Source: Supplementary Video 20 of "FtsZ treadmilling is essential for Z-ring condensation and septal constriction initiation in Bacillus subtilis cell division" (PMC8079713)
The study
FtsZ forms a ring (Z-ring) of treadmilling filaments at the division site of this rod-shaped bacterium. The authors image living cells and stop treadmilling with the antibiotic PC190723 (PC19) to test what it does at each stage of division.

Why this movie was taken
It belongs to the drug assay in two-colour strain SH212, which carries GFP-FtsZ (green, extra copy expressed at low level) and HaloTag-PBP2B labelled before imaging with JF549 dye (magenta). PBP2B is a septal cell-wall synthesis enzyme; overlap looks white. Cells lie flat in a microfluidic chamber under continuous flow, first of blank medium and then of medium with PC19 (label '+PC19'). Single panel; 71 frames, apparently 1 min apart; the clock appears to be hours:minutes, from -00:31 to 00:39, with zero probably at drug arrival. Scale bar 5 µm. A white circle marks one site; its meaning is not stated. Which ring category this movie was chosen to illustrate is unsure.

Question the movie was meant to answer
What happens to division rings after PC19 is added, and does it depend on how much PBP2B they carry?

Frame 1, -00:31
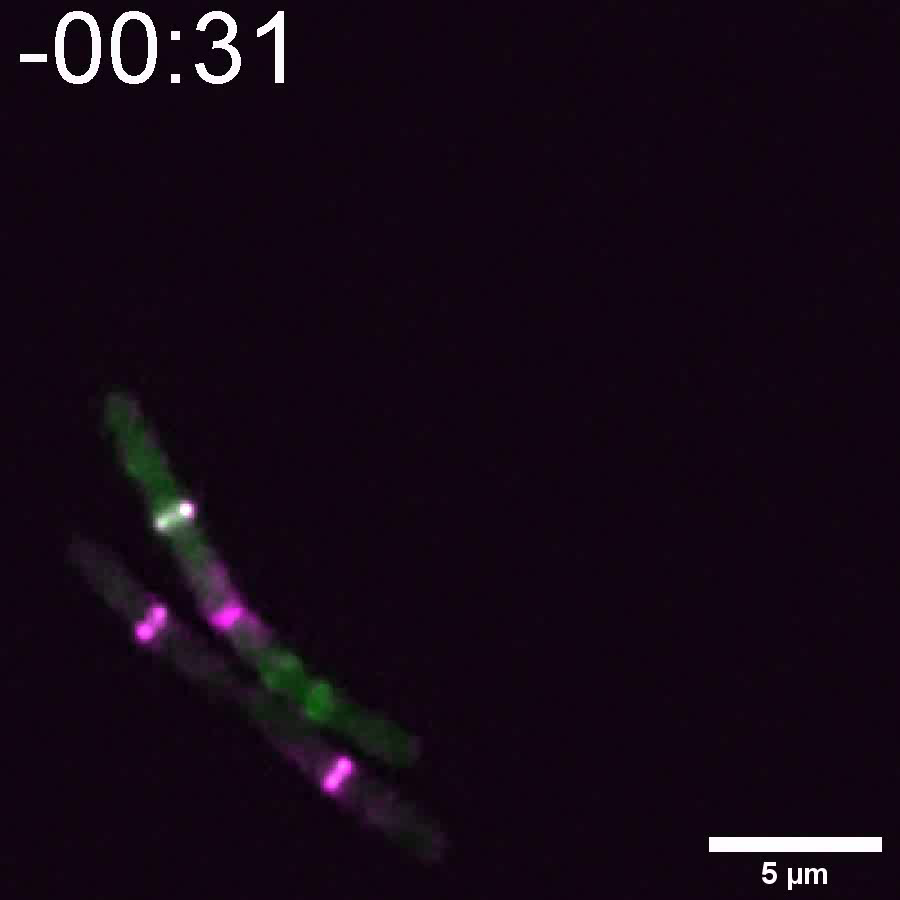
These two chains of rod-shaped *B. subtilis* are growing in blank medium, about half an hour before the clock's probable drug-arrival point, and their division sites appear to be at different stages. Normally FtsZ filaments gather at midcell and treadmill, adding subunits at one end and losing them at the other. This condenses them into a Z-ring that recruits PBP2B and its partners, which build the septum inward.

In the upper chain, one ring carries both proteins: GFP-FtsZ and PBP2B coincide in a band with bright edges, as expected for a ring seen side-on, so the synthesis machinery has already arrived. Farther along, GFP-FtsZ forms diffuse patches and a loose band with little PBP2B, probably an assembling ring. Between them, a PBP2B-rich site has almost no GFP-FtsZ, perhaps a septum finishing after FtsZ has left.

The lower chain has two strong PBP2B bands with little GFP-FtsZ. Its cytoplasm is also dim in GFP, so these cells may simply express little of the extra copy; unlabelled FtsZ could still be present.

PC19 stabilises FtsZ filaments and stops treadmilling. The test is whether PBP2B-poor rings fail while PBP2B-rich ones go on constricting.

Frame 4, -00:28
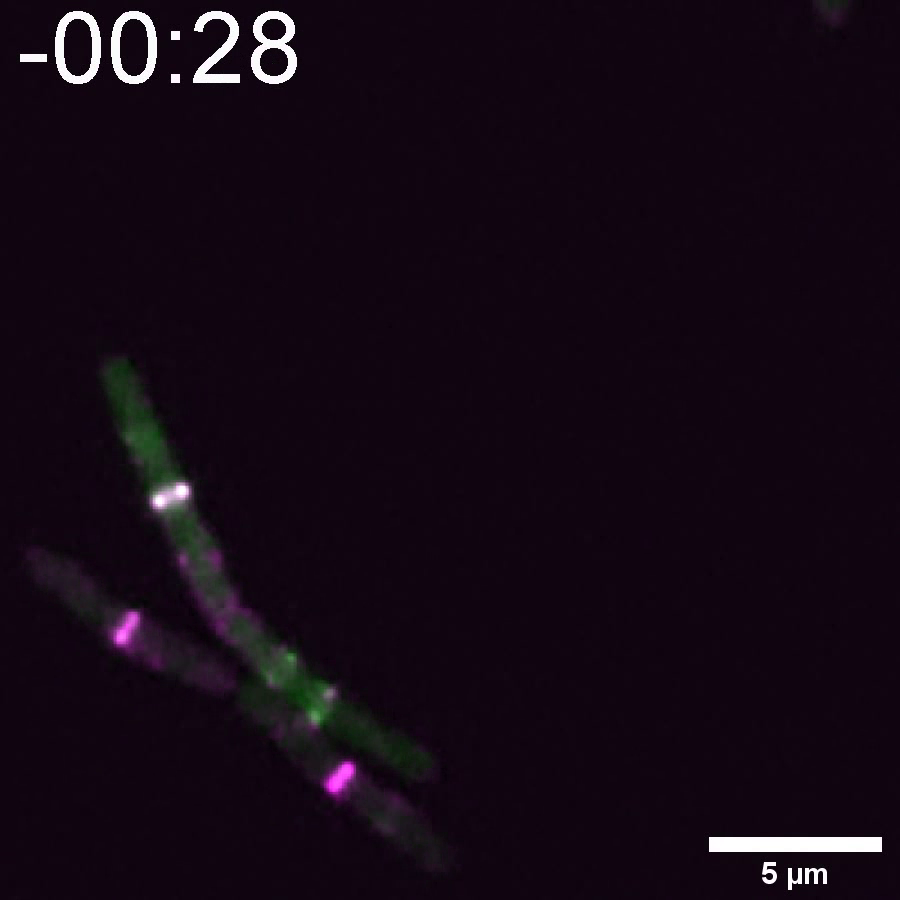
The cells are finishing one division while building the next. In the upper chain, the PBP2B-rich site with almost no GFP-FtsZ loses its band within about three minutes, leaving weak PBP2B signal along the side membranes. This supports the earlier guess of a septum finishing after FtsZ has left: PBP2B probably diffuses away once its work there ends, since bleaching would have dimmed the other bands too.

Farther along, the diffuse GFP-FtsZ resolves into a narrower band with bright edges, and a trace of PBP2B appears at one edge. Filaments are probably bundling into a Z-ring that is starting to recruit the synthesis machinery. A second, looser GFP-FtsZ patch persists nearby, so condensation is incomplete.

The ring carrying both proteins persists, with no clear constriction yet. The lower chain bends sharply between its two PBP2B bands, probably hinging where two daughter cells have already divided.

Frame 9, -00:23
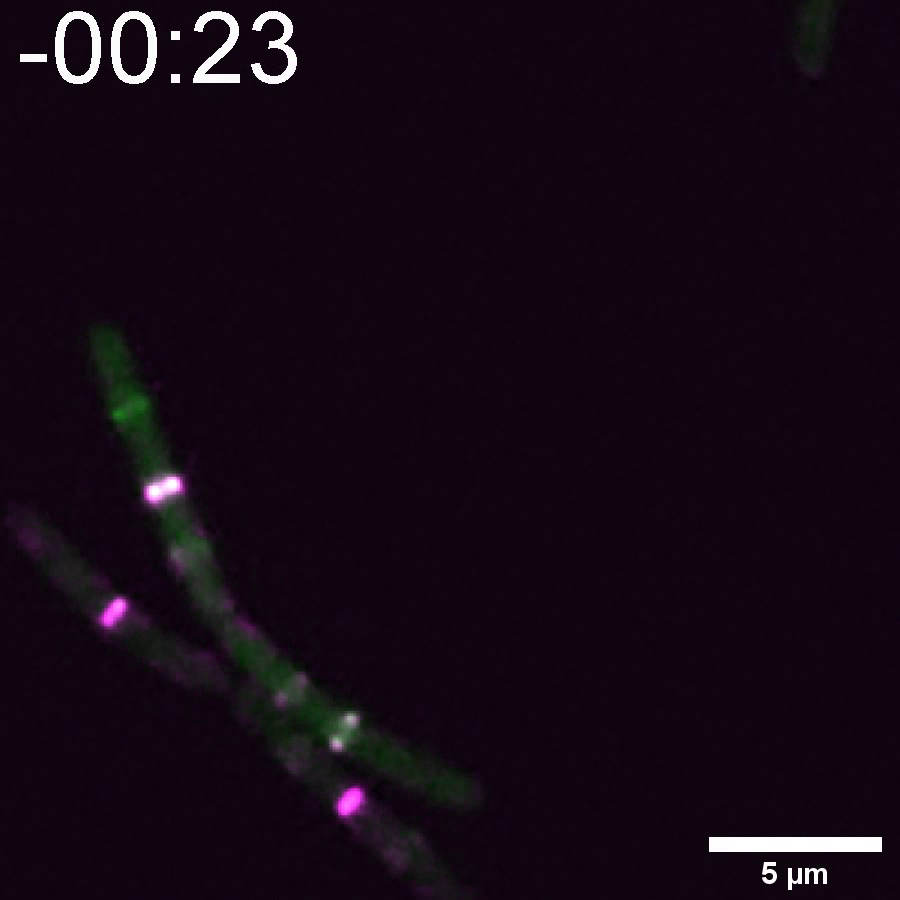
The cells are starting the next round of division before the current one ends. In the upper chain's end compartment, GFP-FtsZ gathers as a faint, flickering band, clear by now and roughly midway between the pole and the ring carrying both proteins. It has no detectable PBP2B, as expected of a nascent Z-ring.

Farther along, the assembling ring narrows from a loose band to a sharp one over about three minutes. PBP2B now overlaps GFP-FtsZ at both edges, supporting the earlier guess that condensation leads into recruitment. The looser patch beside it loses part of its GFP-FtsZ; its subunits may have re-entered the shared pool and fed the winning ring.

The ring carrying both proteins gains PBP2B and its edges draw together by about a tenth, so it is probably beginning to constrict. In the lower chain, the PBP2B bands shorten slightly and their paired edges merge, probably septa closing inward. Without drug, then, young and mature rings coexist and progress.

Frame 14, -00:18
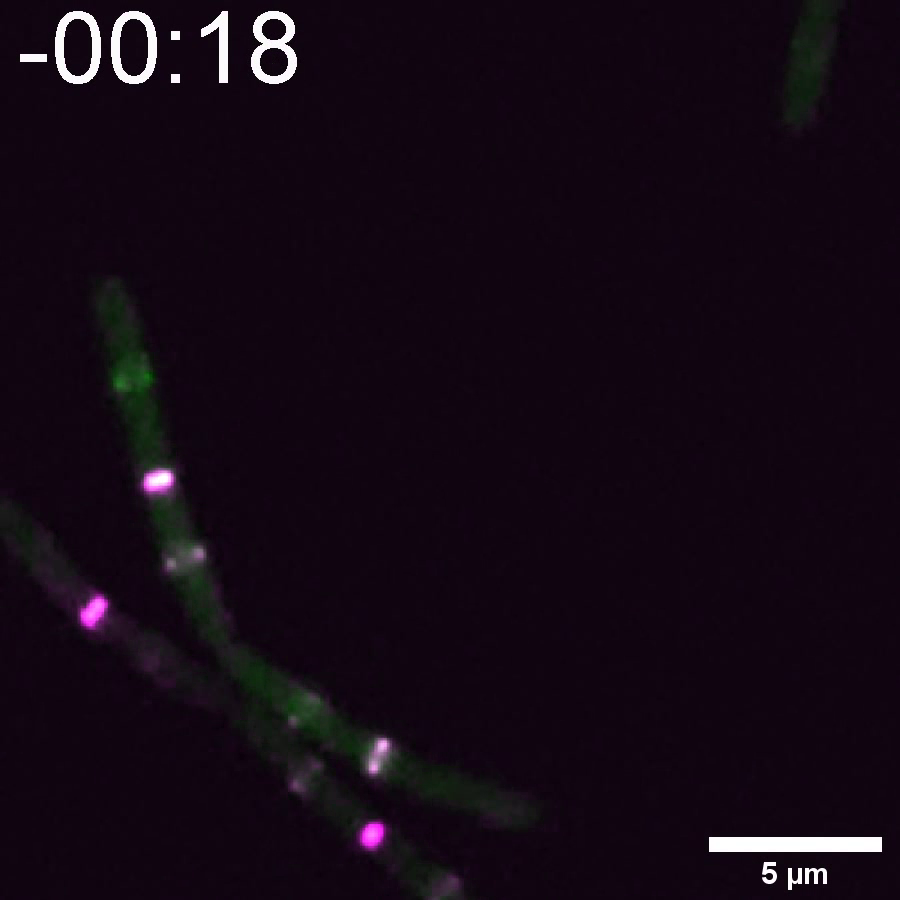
The oldest septa are now closing while younger sites recruit their machinery. In the upper chain, the constriction of the ring carrying both proteins becomes unmistakable: its paired edges draw together by about a quarter in five minutes into one shorter bar. GFP-FtsZ narrows with the closing edge, as expected if FtsZ rides it while PBP2B helps build the wall inward; PBP2B seems to reach farther out, but its signal is saturated here, which by itself would widen it. In the lower chain, the PBP2B band farther along shrinks to a compact spot, probably a nearly finished septum; its partner barely changes.

Beside the constricting ring, diffuse GFP-FtsZ condenses within about two minutes into a band with PBP2B at both edges, so recruitment can follow condensation closely. The next assembling ring gains PBP2B without clearly narrowing.

The end compartment's nascent ring instead loosens into a patchy band, still without PBP2B, so early condensation looks reversible. The looser patch I thought was losing its FtsZ brightens intermittently, so it has not clearly been outcompeted.

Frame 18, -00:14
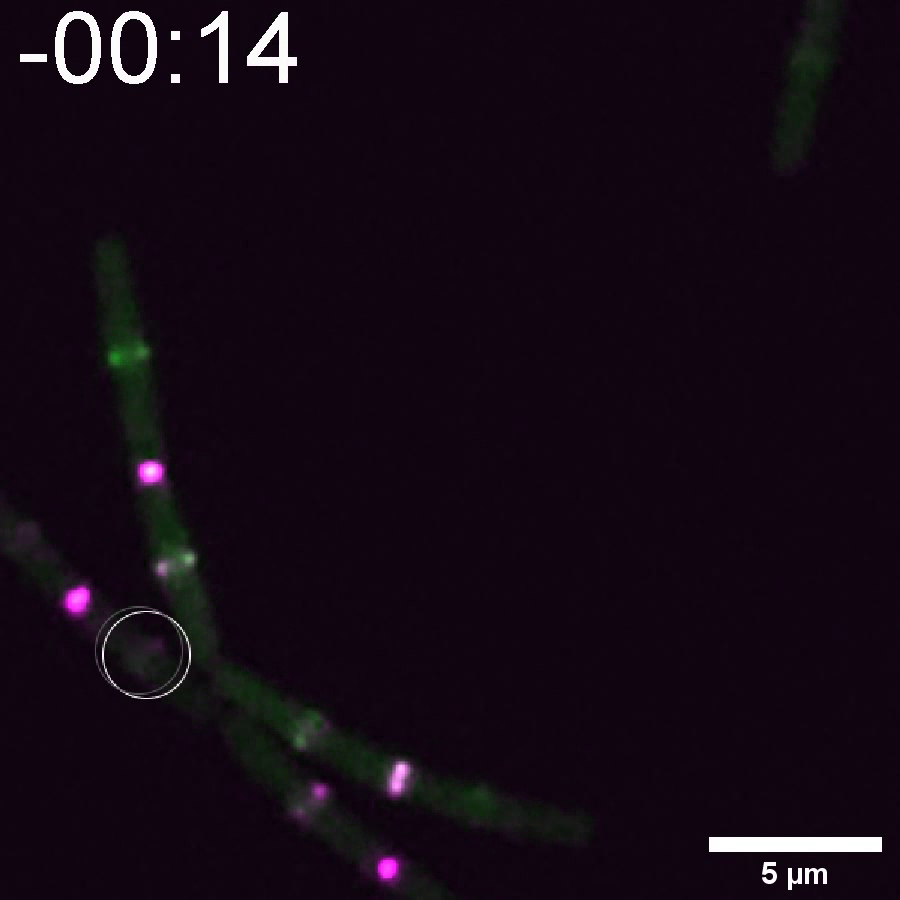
The septa that already carry abundant PBP2B are closing while FtsZ begins to leave, and younger rings are still assembling behind them. In the upper chain, the constricting ring shrinks from a short bar to a compact spot in four minutes, and its central GFP-FtsZ falls by more than half while PBP2B falls only slightly. This fits the earlier guess that FtsZ leaves before PBP2B. The lower chain's previously stalled-looking PBP2B band also shortens.

In the end compartment, GFP-FtsZ stays somewhat loose until about -00:15 and then tightens into a sharp ring, still without detectable PBP2B. Its loosening was therefore a temporary rearrangement. The looser patch farther along now has GFP-FtsZ at both edges, so it is becoming a ring after all, with little PBP2B. The mature ring next to it gains PBP2B and its edges draw closer by about a fifth, so it has probably begun to constrict.

The circle marks a faint, diffuse site between the lower chain's two septa, with traces of both proteins, perhaps a nascent ring being tracked.

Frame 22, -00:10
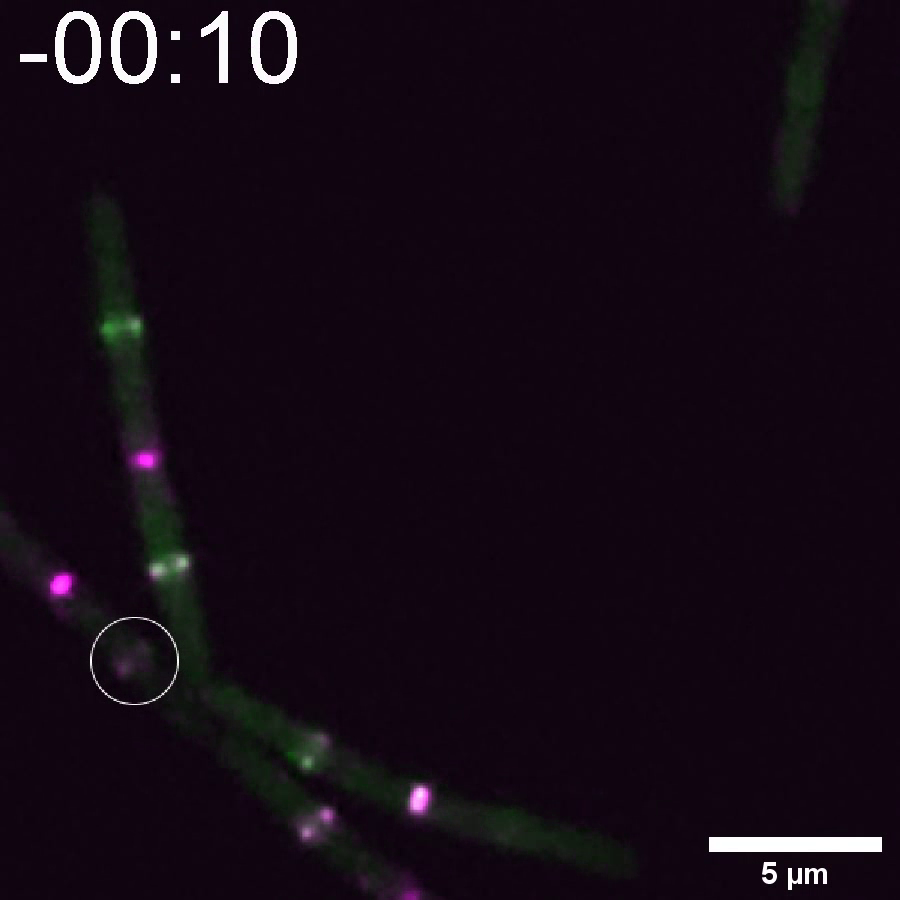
The upper chain's oldest septum is finishing, in the order suspected earlier. Its compact spot still holds a little GFP-FtsZ at -00:12 and loses the last that can be seen by about -00:11, while PBP2B stays bright, then shrinks and dims by -00:10 as weak PBP2B signal appears along the neighbouring membranes. Wall synthesis probably finishes without a visible Z-ring, then releases PBP2B. The chain's other mature ring follows behind, closing from a bar toward a compact spot that still holds both proteins.

Younger rings gain PBP2B. The ring beside the oldest septum now has both proteins balanced at both edges, and the end compartment's FtsZ ring shows its first hint of PBP2B at one edge. The formerly loose patch stays uneven: its brighter GFP-FtsZ edge switches sides from minute to minute, probably as filament clusters move around the circumference.

In the lower chain, a two-edged PBP2B ring sharpens between the circled site and the far septum. The circled site still has only faint, shifting PBP2B spots, so it remains immature ten minutes before the probable drug arrival.

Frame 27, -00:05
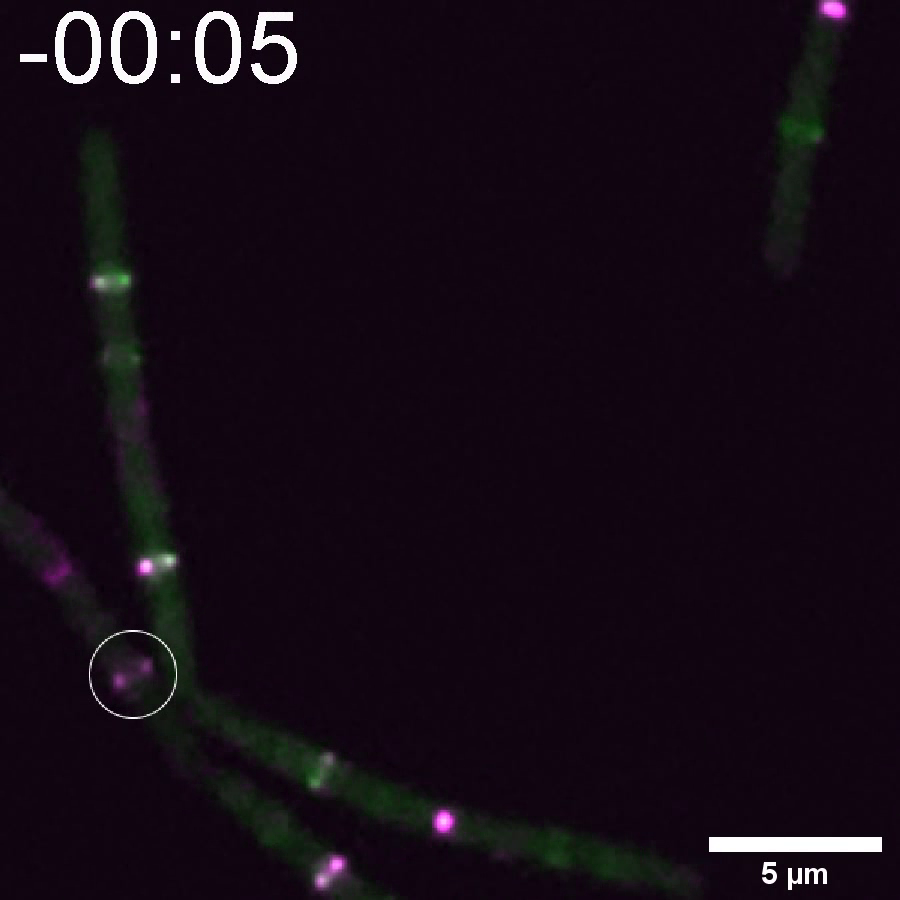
The cells release PBP2B from completed septa while starting the next round of rings. At the upper chain's oldest septum, the PBP2B spot fades, spreads into a dim full-width band at about -00:07, then nearly disappears. The lower chain's septum beyond the circled site follows two minutes later. PBP2B probably disperses into the newly made polar membranes once constriction ends.

GFP-FtsZ meanwhile gathers at new sites: between the upper chain's end ring and that finished septum, more weakly in its opposite end compartment, and in the separate cell entering view. None has clear PBP2B. The first lies near a future daughter's midcell, so rounds of division overlap.

The end compartment's ring has now recruited PBP2B, confirming the earlier hint. The ring beside the finished septum gains PBP2B and its edges draw slightly closer, while the remaining mature septum compacts to a spot. The circled site resolves into two PBP2B edges, with little GFP-FtsZ, so it is probably organising into a ring just before drug arrival.

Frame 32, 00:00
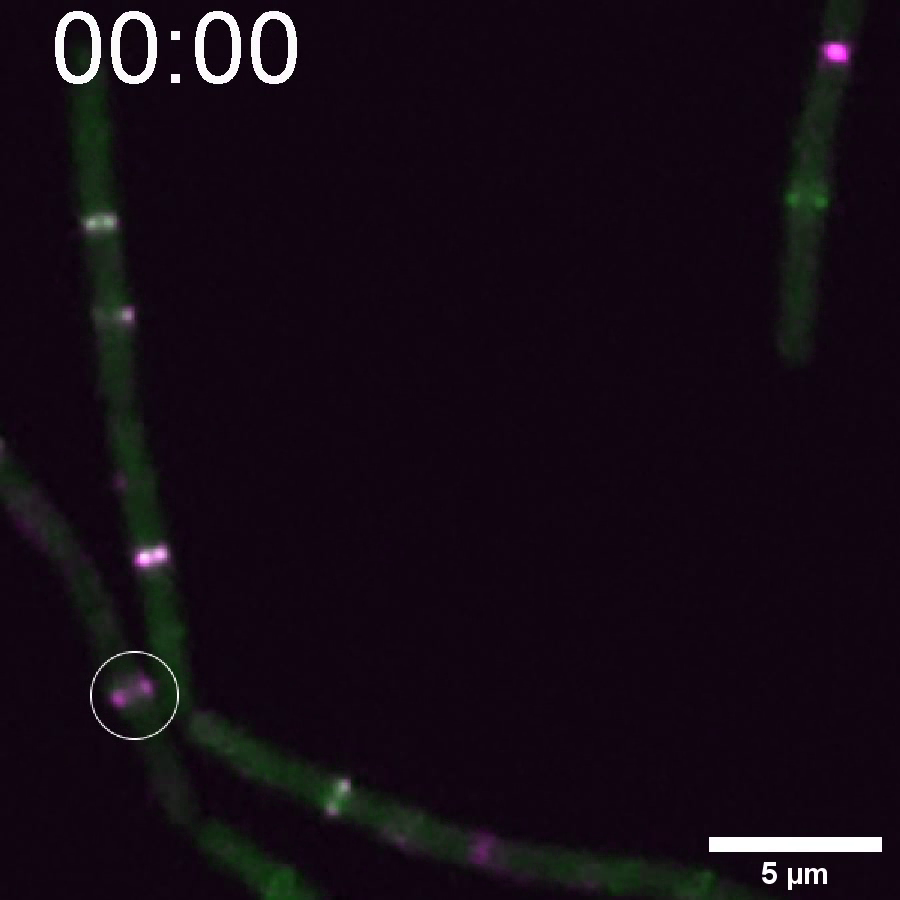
The cells reach the clock's zero with rings at every stage. No PC19 label is showing yet, so this is the untreated baseline. In the upper chain, the remaining mature septum loses its GFP-FtsZ by about -00:01, while its compact PBP2B spot holds until about -00:02, then dims and spreads into a faint full-width band, the same release seen at other finished septa. The ring nearest the earlier finished septum gains PBP2B at both edges, which draw about a fifth closer, and the end ring narrows by roughly a tenth, so both have begun to constrict before any drug.

The nascent site next to the end ring sharpens into paired GFP-FtsZ edges and then gains a PBP2B spot at one edge. In the separate cell, GFP-FtsZ also shows two edges, still without clear PBP2B, but its band is almost twice as broad along the cell. The circled ring brightens in PBP2B but remains wide.

Wall growth continues between rings: the end ring and the constricting one move apart by about 18% in five minutes. PC19 will therefore meet rings with very different PBP2B loads and different degrees of condensation.

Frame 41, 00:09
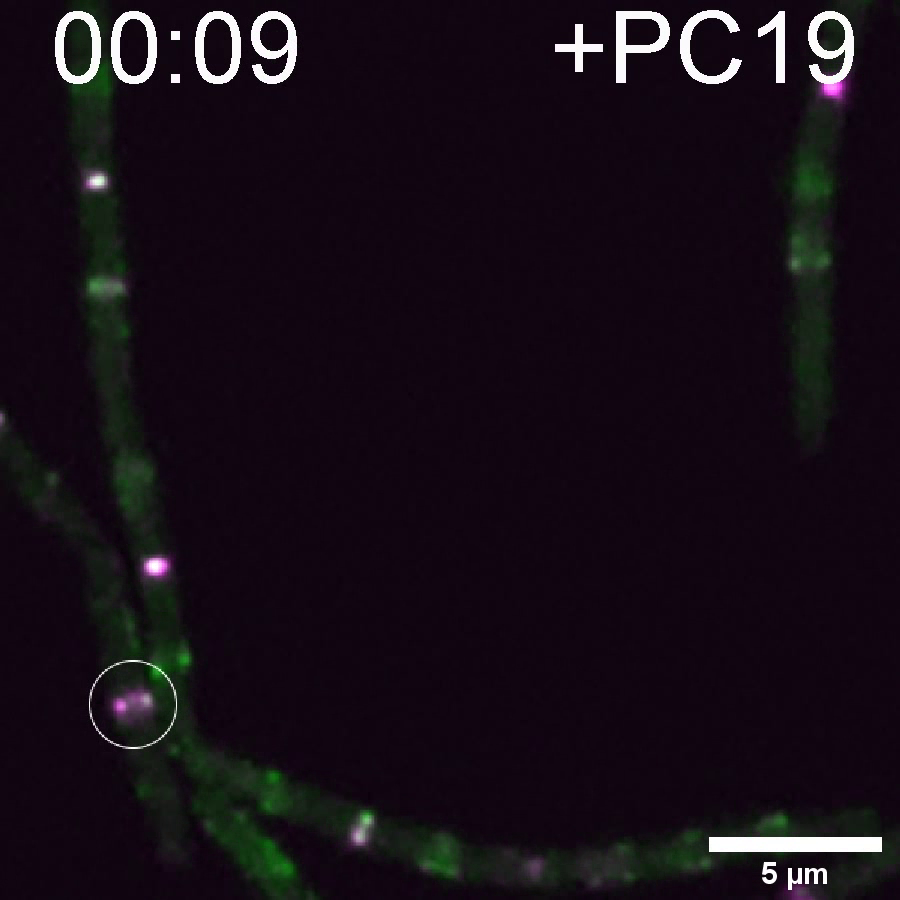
The PC19 label appears by 00:01, yet the two rings already constricting keep constricting. In the upper chain, the end ring closes from two separate edges to a bar by about 00:05 and a compact spot by 00:09. The PBP2B-rich ring follows the same course at about 25 nm in diameter per minute, within the range of the chain's untreated rings. PC190723 halts treadmilling within seconds in other work (PMC10994842), so synthesis already under way probably does not need it. The bent arm's ring also gains PBP2B and its edges draw slightly closer.

Younger sites progress less. The sharp young ring beside the end ring carries both proteins but narrows only slightly, and the separate cell's FtsZ band roughly doubles in breadth along the cell as a second FtsZ patch forms nearby: its condensation is reversing. The circled ring stays wide, its brighter PBP2B edge alternating.

GFP-FtsZ gathers into irregular foci in many compartments from 00:01–00:03 onward, probably stabilised filaments that do not condense, although the earliest could be ordinary nascent rings. Elongation also falls from about 3.2% to 1.6% per minute, through drug or medium change; the movie cannot say which.

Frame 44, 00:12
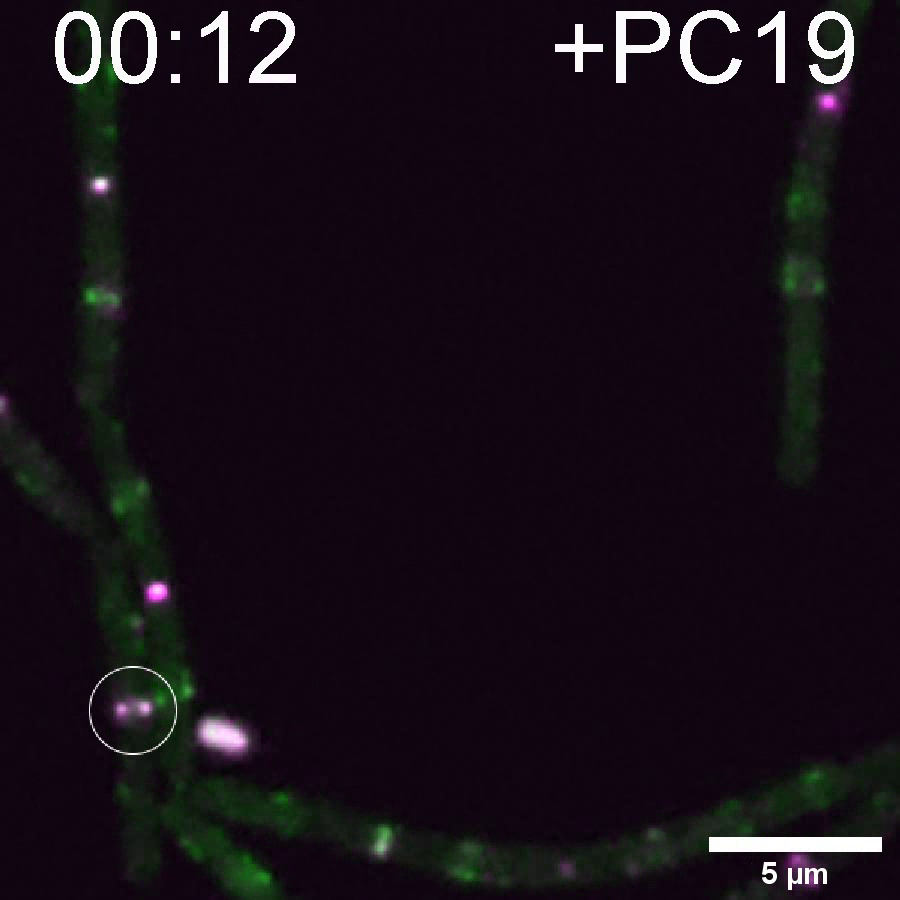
The mature septa keep finishing under PC19, and FtsZ still leaves one of them in the untreated order. In the upper chain, the compact septum farther from the end loses more than half of its GFP-FtsZ between 00:09 and 00:12, while PBP2B stays as a bright spot. So stabilised filaments can evidently still be cleared late in closure. The end ring's spot still holds both proteins.

The circled ring's two edges, now both carrying FtsZ and PBP2B, move perhaps a tenth closer together. It has probably begun to constrict, though it needs more time to be sure. The bent arm's ring condenses into a short bar with less obvious PBP2B.

PBP2B-poorer sites instead lose order: the young ring beside the end ring becomes uneven, with separated FtsZ and PBP2B patches, and the separate cell's FtsZ stays a broad, loose band. Scattered FtsZ foci persist. The two compact septa move about 6% apart in three minutes, so elongation continues, though still more slowly than before the drug.

